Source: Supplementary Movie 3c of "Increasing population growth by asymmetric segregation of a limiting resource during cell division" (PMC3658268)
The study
The authors move budding yeast from rich medium to medium poor in zinc, iron or copper in a microfluidic flow cell, follow single cells and their lineages by time-lapse microscopy, and compare mother and daughter cells in division and in response to further stresses.

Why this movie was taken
It belongs to the stress tests. Cells spent 12 h in low zinc, then 16 h in rapamycin (16 µM, a TOR inhibitor), and were resupplied with rich medium. The movie is a zoom on part of one colony during the recovery stage, apparently wild type. The view is a single grey bright-field-like panel; cells lie in a planar layer. Numbers are added by the authors' tracking: blue, mothers (divided at least once before); red, daughters (not divided before); green, any cells newly born during recovery. The strain carries bud-neck (Cdc10-GFP) and nuclear (Acs2-mCherry) markers, but no fluorescence is evident in the frames seen. Imaging was generally every 6 min; this movie's interval is not stated, and no clock or scale bar is seen.

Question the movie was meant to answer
What happens to mother and daughter cells after rapamycin is replaced by rich medium?

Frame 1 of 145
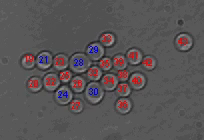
These are budding yeast, which divide asymmetrically: a mother grows a bud that separates as a smaller daughter, and the daughter normally needs a longer G1 to reach the size for Start, when G1 cyclins (Cln3, then Cln1/2) lift Whi5 repression and a new bud forms. TORC1 ties this step to nutrients by driving ribosome production and protein synthesis. Rapamycin, bound to Fpr1, blocks TORC1, and in other work this leads to low cyclin synthesis, autophagy and a G1, quiescence-like arrest. Here that block followed 12 h of zinc scarcity, so the cells have met two growth-limiting stresses. The movie asks which cells re-enter the cycle once rich medium returns, and whether having divided before matters.

The colony now looks arrested. Its cells are round, with no clear small buds, as expected of G1 cells, although one frame cannot prove arrest and the labels hide some detail. Five mothers sit among about nineteen daughters, and most mothers are larger, cell 28 especially, so any later difference could reflect size as well as division history. The smooth interiors of mothers such as 30 are probably enlarged vacuoles. All outlines are intact, but that does not yet show which cells are alive. No newborn cells are marked.

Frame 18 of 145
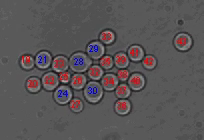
Most of the colony is still held before Start, while mother 28 may be the first cell to break out. Between neighbours 29 and 32, its side, nearly round before, has drawn out into a blunt point that persists through the later part of this interval, so it is unlikely to be flicker. This is probably an emerging bud, where Cdc42-directed actin delivers secretory vesicles to one patch of wall. No neck is resolved, though, so a cell squeezed into the gap by its neighbours remains possible.

The other four mothers and all the daughters show no clear bud, and no newborn is marked. Daughters such as 23 and 41 look marginally larger and the colony has loosened slightly, which could mean growth has resumed, but sharper focus makes small size changes unreliable. A lag fits cells that must clear rapamycin, reactivate TORC1 and rebuild ribosomes before accumulating enough G1 cyclin. One candidate cannot yet establish a mother advantage, especially as 28 is also the largest cell.

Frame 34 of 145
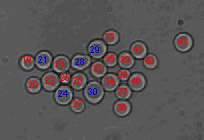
Mother 28 appears to have died rather than re-entered the cycle. It kept its size and blunt point for most of the interval, then collapsed abruptly near the end into a shrunken, distorted, more refractile body, losing roughly half its visible area. That is too fast for starvation or autophagy and fits loss of plasma-membrane integrity: turgor escapes and the elastic wall recoils. Its neighbours kept their shape, which argues against an osmotic shift in the medium. No viability dye confirms death.

The point I took for a probable bud never formed a neck, so it may have been a failed bud or a weak patch of wall giving way under turgor. Regrowth would strain such a wall, but this cause is a guess.

The other four mothers and the daughters stay intact, without clear buds. Slight spreading, with 29 and 32 perhaps larger, hints at resumed growth before Start. One death suggests mothers may be vulnerable, but 28 was also the largest cell.

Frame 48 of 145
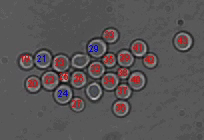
Mother 30 has now died in the same way as 28, so the loss of mothers looks less like a one-off. It held its size and round outline for most of the interval, then shrank abruptly near the end, losing over a third of its area and gaining a bright rim, and its number was dropped soon after. The speed again fits membrane failure and loss of turgor. Mother 28 has not regained volume, which strengthens the reading that it is dead.

Unlike 28, mother 30 showed no blunt point beforehand, so a failed bud is not needed for this death. What 30 did have was a probable giant vacuole pressing the cytoplasm into a crescent. Vacuole rupture or failed volume control on resupply could be the cause, but that is a guess. Mother 29 has a similar interior and remains intact.

Two of five mothers have collapsed and no daughter has, although the victims were the largest cells. No survivor shows a clear bud, so division has not visibly resumed.

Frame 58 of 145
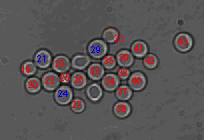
The living cells still seem to be in the lag before Start: no survivor shows a resolved bud or neck, and no newborn is marked. Growth itself is probably under way. Daughters 32 and 39 change little within this interval, but each is now about a sixth wider than at the start, while small daughters such as 27 and 42 have hardly changed, so focus alone is an unlikely cause. This fits TORC1 reactivating and biosynthesis resuming ahead of division, cell by cell.

Daughter 19 swung from the side of mother 21 into the space between 21 and 20 early on, then stayed there. A jump this abrupt, with little change in size, is passive: flow or a nudge from growing neighbours probably rolled a loosely attached cell, since budding yeast cannot crawl. The number of daughter 33 slipped off its body at the end. The uncovered cell is smooth and round with no bud beside it, so this is a tracking offset rather than a sign of division.

Mothers 28 and 30 remain shrunken, strengthening the case for irreversible loss of membrane integrity. Mothers 21, 24 and 29 kept their volume, so mother status alone has not meant immediate collapse. No daughter has collapsed.

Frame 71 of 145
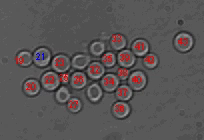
Mothers 29 and 24 have now died too, leaving 21 as the only intact mother of five. Mother 29 shrank abruptly early in the interval, while 24 kept its full outline until near the end and then collapsed; neither regained volume. Each fall again fits sudden membrane failure and loss of turgor. Faint material appeared beside 29 as it collapsed and stayed there, possibly leaked contents. Staggered deaths among intact neighbours suggest each mother reaches its own failure point, rather than one shock from the medium.

Size alone explains this less well now: daughters 22, 40 and 43 are about as large as 24 was and remain intact. Mothers may carry damage or poorer vacuolar control from the stresses, but that is a guess.

Daughter 33 was displaced as 29 collapsed and shows no bud, so its earlier number slip was probably tracking of that move. Daughter 19 also shifted passively, around 21. All daughters remain intact, but none has clearly budded, so their recovery is still unproven.

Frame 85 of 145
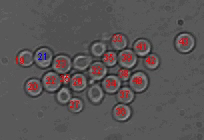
Daughter 32 is probably the first cell to pass Start. A small bright body emerged as a nub on its edge about midway through the interval, in the gap toward daughter 26 and a dead mother, then grew steadily into a distinct bead still touching 32. Steady growth at one fixed site fits a bud, with Cdc42 polarising secretion and a septin collar forming at its base. The neck is not resolved, so a bud from 26 or material leaked from the dead mother remains possible. No newborn is marked yet.

Growth is now more convincing too: daughters 39, 40 and 22 have enlarged gradually, and 36 and 37 have been pushed outward. This fits TORC1 restoring biosynthesis before G1 cyclins reach threshold, after a long lag.

No further cell collapsed. The four dead mothers stay shrunken, and mother 21 remains intact but unbudded, so the contrast now includes daughters growing and possibly dividing, not merely surviving.

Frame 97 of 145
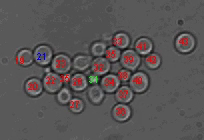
Daughters are now leaving the arrest one by one. The bead beside daughter 32 kept growing and was tracked midway through the interval as newborn 31, which strengthens the bud reading. The label shows that the authors scored a new cell, not that it has separated, and its number now hides the neck, so 32 is still only the probable parent.

A second small bright body appeared late on the edge of daughter 22, in the gap toward 21 and 23, and grew quickly. It touches 22 most closely, so 22 has probably passed Start too. Daughter 39 has gradually drawn out into a point between 38 and 40. That could be polarised growth before a bud, but mother 28's point ended in collapse, so it needs a neck to be convincing.

The staggered timing suggests each daughter reaches its G1 cyclin threshold separately; 22 and 39 had already enlarged. Mother 21 remains intact without a clear bud, and no further cell has collapsed.

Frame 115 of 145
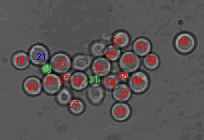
Recovery is continuing in daughters, but it is no longer free of loss. Daughter 34 has probably collapsed: it kept its full round outline at first, then shrank abruptly in the early part of the interval and stayed small, while 37 settled toward the freed space. In the very same step its small neighbour 38 shrank a little and turned brightly refractile, so 38 has probably collapsed too, although its number hides most of it and a tilt out of focus is possible. Both resemble the mothers' membrane failure and turgor loss, and their coincidence suggests that one failure may mechanically disturb the next cell. The numbers remain and no viability dye confirms death. Collapse is therefore not exclusive to mothers. With four of five mothers lost against one or two of many daughters, division history may shift the odds rather than decide the outcome.

The body beside daughter 22 brightened, grew and was scored as newborn 18, which supports 22 having passed Start. Mother 21 and daughter 19 moved outward, probably pushed by this growing bud. The labels hide both bud necks, so separation of 18 or 31 cannot be judged.

Daughter 39 is larger but rounder, so its earlier point has not become a bud. Mother 21 stays intact and unbudded.

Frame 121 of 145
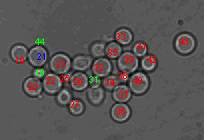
Budding may have reached the last intact mother, while another daughter has probably died. A newborn, 44, is now scored against the outer edge of mother 21. If it is her bud, the 16 h rapamycin block left at least one mother able to pass Start, but its number covers the site and no bud or neck is resolved.

Daughter 41 held its full outline, then shrank abruptly late in the interval, losing about 40% of its area, and stayed small, and 42 settled inward. This again fits membrane failure and turgor loss, so continued intactness after resupply did not guarantee survival. Daughter losses, now 34, 41 and probably 38, remain few compared with four of five mothers.

Newborn 18 jumped midway from the space beside 23 to the space between 20, 21 and 22, as 19 also shifted. Either 22 rolled with its bud attached or 18 has separated; the neck cannot be seen. A tiny body also appeared on daughter 20's outer edge and persisted, a possible early bud, though debris is not excluded.

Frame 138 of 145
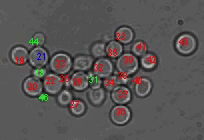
Mother 21 has almost certainly passed Start. With its number shifted aside, newborn 44 is seen as a smooth, round body joined to her outer edge at a narrow contact, and it emerged steadily from behind the label while 21 kept her size. That is what a bud fed by polarised secretion should do. So the one mother that escaped collapse can still bud, which suggests that the mothers' deficit here lies mainly in survival.

Daughter 40 has probably died. It kept its full outline until near the end, then shrank abruptly to an oval, losing about a third of its area and pulling away from 37 and 38. It had been growing earlier, so renewed growth does not guarantee survival; strain on a weakened wall or membrane is a guess. Three daughters have now clearly collapsed, and 38 probably has, against four of five mothers.

The tiny body on daughter 20 is now scored as newborn 46, favouring a bud over debris, though its label hides any growth. Newborn 18 stays wedged between 20, 21 and 22, its parentage still unconfirmed.

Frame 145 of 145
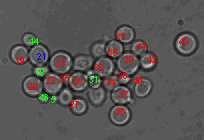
The survivors are still entering the cycle as the movie ends, and no further cell collapses. Daughter 37 has probably begun to bud: a bright spot on its edge, on the side between 40 and 36, grows steadily into a protruding nub, though no neck is resolved. A second bright body, never numbered, grows in the gap between 26, 32 and newborn 31. It could be another bud of 32 or the first of 26, but the number of 31 hides its base. Newborn 5 is scored late against the edge of daughter 22 facing a dead mother. If it is a bud of 22, then 18 is either already separated or not hers; the labels hide both attachments.

Newborn 44 shifted abruptly partway around mother 21 early on, then held still, with both keeping their size. Mother 21 may have rolled with her bud attached, or 44 may have separated, so division remains unproven.

Overall, four of five mothers collapsed against three or four of 19 daughters, while several daughters grew and probably budded. Daughters therefore recover better here, perhaps because mothers retain more stress damage, but that cause is a guess, and one small colony cannot fully separate division history from size.

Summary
Budding yeast couple division to nutrients: TORC1 drives protein synthesis and growth, and G1 cyclins then trigger Start and budding. After zinc scarcity and rapamycin, this colony of five mothers and 19 daughters began unbudded and apparently arrested (frame 1). The sampling interval is not stated; at 6 min per frame, the movie would span about 14 h.

Mothers failed first. Cell 28 collapsed at frame 34, 30 at frame 46, 29 at frame 59 and 24 at frame 68. Each shrank within one frame without regaining volume, as expected from membrane rupture and turgor loss, and its number was removed within three frames. Most daughters meanwhile enlarged, suggesting that biosynthesis had resumed. A probable bud emerged from daughter 32 by frame 85 and was scored as newborn 31 at frame 90. Newborns 18, 44, 46 and 5 were scored at frames 103, 120, 123 and 142. Newborn 44 lay on mother 21, the only surviving mother. Unnumbered probable buds on 37 and between 26 and 32 were growing at the end. Daughters 34, 41 and 40 collapsed at frames 101, 120 and 138, and 38 probably failed in the same step as 34. Labels hide most necks, so cell separation was never proven.

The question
The movie answers the question partly. Most mothers collapse, whereas most daughters stay intact, grow and begin, slowly, to produce probable buds. Frames 34, 48 and 71 show the mothers' losses; frames 85 to 145 show budding. Four of five mothers collapsed, against three or four of 19 daughters. Daughter 25 looked slightly smaller and brighter from early on, but crowding could explain that. Budding yeast daughters have been described as the more stress-vulnerable partner (PMC5643315), so the reverse pattern here is notable. Division history is not decisive, because mother 21 survived and probably budded. Size is also confounded, bud parentage is mostly inferred, and no dye confirms death. This is one small colony of related cells.

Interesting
1. Collapse was abrupt and mostly staggered, with mothers failing before visible budding and daughters later. This suggests cell-specific failure points, perhaps in the wall, membrane or vacuole; mothers 29 and 30 had probable large vacuoles. Daughter 38 changing with its neighbour 34 hints at mechanical coupling too. The timing is fairly certain, the cause a guess. Propidium iodide with a vacuolar marker would show what fails first, and osmotic support with sorbitol would test whether turgor drives it.

2. Daughters 39 and 23 grew to about the size mother 28 had at the start, yet showed no clear bud. Growth may have recovered before Start; in other work Start follows accumulated Cln3 activity on Whi5 (PMC4378612), so low Cln3 or persistent Whi5 could delay it. The enlargement is clear, but swelling or a hidden bud is possible. Whi5 localisation, Cdc10-GFP and a dry-mass measurement would distinguish these.

3. Three collapsed mothers lost rim contrast slowly, 30 to less than half of its value just after collapse, while 24 did not fade. They may leak or digest their contents, possibly releasing nutrients or hydrolases to neighbours. Living cells kept their contrast, so focus alone is unlikely. A cytosolic fluorescent protein would measure leakage, and comparing isolated with clustered cells would test effects on neighbours.

